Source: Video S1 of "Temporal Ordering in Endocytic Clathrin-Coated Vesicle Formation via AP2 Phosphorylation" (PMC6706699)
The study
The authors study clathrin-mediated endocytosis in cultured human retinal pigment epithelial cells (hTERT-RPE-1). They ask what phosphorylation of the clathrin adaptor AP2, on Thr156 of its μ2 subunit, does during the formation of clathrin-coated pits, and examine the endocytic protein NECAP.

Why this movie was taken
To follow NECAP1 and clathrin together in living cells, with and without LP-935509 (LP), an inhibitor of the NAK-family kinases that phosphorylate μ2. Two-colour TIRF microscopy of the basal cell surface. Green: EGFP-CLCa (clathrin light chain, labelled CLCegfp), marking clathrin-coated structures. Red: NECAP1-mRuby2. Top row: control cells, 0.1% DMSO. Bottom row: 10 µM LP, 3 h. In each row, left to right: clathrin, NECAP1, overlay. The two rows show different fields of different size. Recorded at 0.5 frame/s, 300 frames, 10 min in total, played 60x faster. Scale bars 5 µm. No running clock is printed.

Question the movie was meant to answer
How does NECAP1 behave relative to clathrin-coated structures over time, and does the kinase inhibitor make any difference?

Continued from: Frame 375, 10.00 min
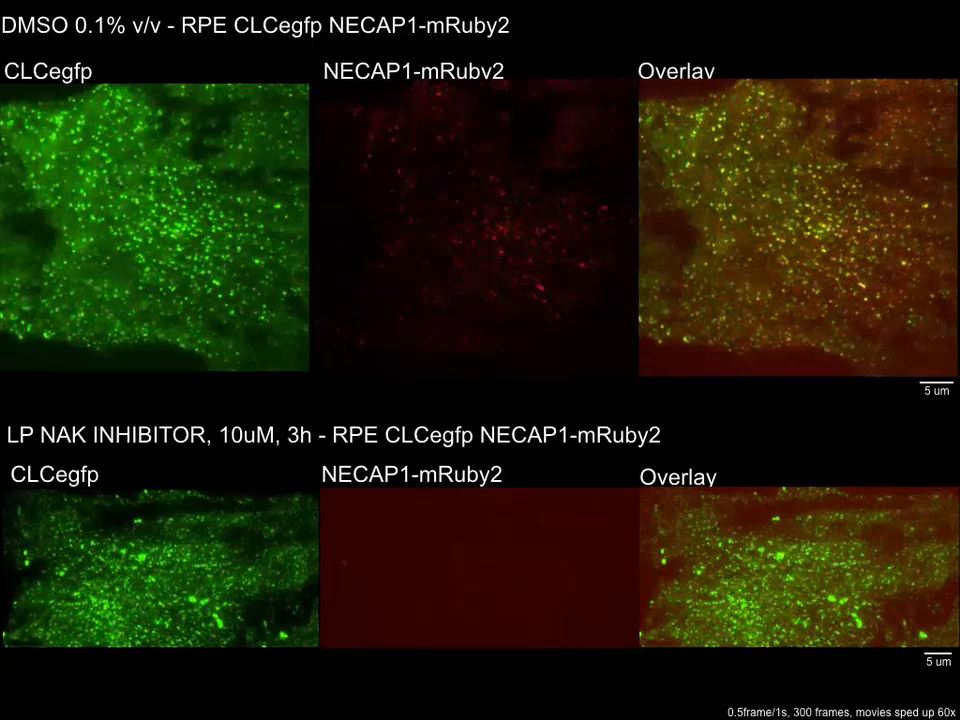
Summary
In RPE cells, AP2 binds PIP2 and cargo at the plasma membrane and gathers clathrin into pits, which mature or abort. NAK-family kinases phosphorylate μ2 on Thr156, and NECAP1 binds AP2. The film shows the recording once, from 0.00 to 5.96 min on the label, and then replays its first two thirds; the first showing appears to hold all ten minutes, so real intervals are about 1.7 times the labelled ones. In the control cell, clathrin coats turned over individually throughout while their density stayed similar. Central coats thinned until about 3 min and then gathered fairly steadily to 5.96 min, with only a slight loosening of the core at 4.79. Beside the dark notch, a group built up from about 2.1 to 2.4 min, dispersed around 3.8 and formed again twice by 5.96. NECAP1 puncta kept coinciding with clathrin as the coats changed, including at a few sites that kept both proteins for minutes. Its diffuse, probably cytosolic haze faded exponentially by about four fifths, as expected from bleaching, and its apparent surge at 5.99 min is only the replay starting. The LP-treated cell, already inhibited for three hours, still made abundant coats. Its largest clathrin patches stayed in place while smaller spots rearranged, and NECAP1 gathered detectably at neither.

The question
The movie answers this partly. In the control, NECAP1 is enriched at clathrin coats in its own channel and stays with the coat population through turnover (0.00, 1.58, 3.16 and 5.96 min). A fifth to a third of clathrin spots carry clear NECAP1 in any one frame, a lower limit set by the dim, compressed signal. Averaged over about 1,500 coats that lasted 30–150 s, NECAP1 rises as clathrin assembles, trailing it by a few seconds at most, and is gone within several seconds of clathrin loss. This resembles mammalian cells in which NECAP's recruitment profile followed clathrin (PMC3062526); compression makes the exact delay uncertain. Under LP, NECAP1 at clathrin spots is no higher than beside them at any time, although clathrin is plentiful. This supports NAK-dependent recruitment, probably through phosphorylated μ2: in vitro, NECAPs bind phosphorylated AP2 and hardly bind a T156A mutant (PMC5785209). It is not proof: each condition shows one field, LP inhibits several kinases, μ2 phosphorylation was not measured, and the LP-treated cell lacks a clear diffuse NECAP1 pool, so low expression or display scaling could contribute.

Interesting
1. The LP-treated cell lacks NECAP1 haze as well as puncta, and its nearly flat channel does not bleach, so what it shows is mostly offset. Blocked recruitment alone should leave cytosolic NECAP1, so expression may be low, NECAP1 may be lost, or the display may hide it. The absence at coats is clear; its cause is not. Imaging the same cell before and after LP, with washout and matched display, plus a NECAP1 blot, would test this.

2. Large, fixed clathrin patches coexist with changing smaller coats under LP. A rough tracking also gives shorter-lived coats there (median about 40 s, against 53 s in the control, for spots seen over 10 s), which could mean more abortive pits, but the two fields differ in magnification and crowding. Control coats can persist for minutes too, and those carry NECAP1. Confidence in the persistence is high; in an LP effect on dynamics, low. Lifetime tracking of raw data across many cells, electron microscopy and a μ2 T156A mutant would help.

3. The control cell repeatedly groups coats at the same places, most clearly beside the dark notch, which filled, emptied and refilled. Local PIP2, cargo or adhesion may promote clustered initiation. Confidence in the grouping is moderate; in the mechanism, low. Tracking initiation sites against a random model, alongside PIP2 and adhesion markers, would test it.

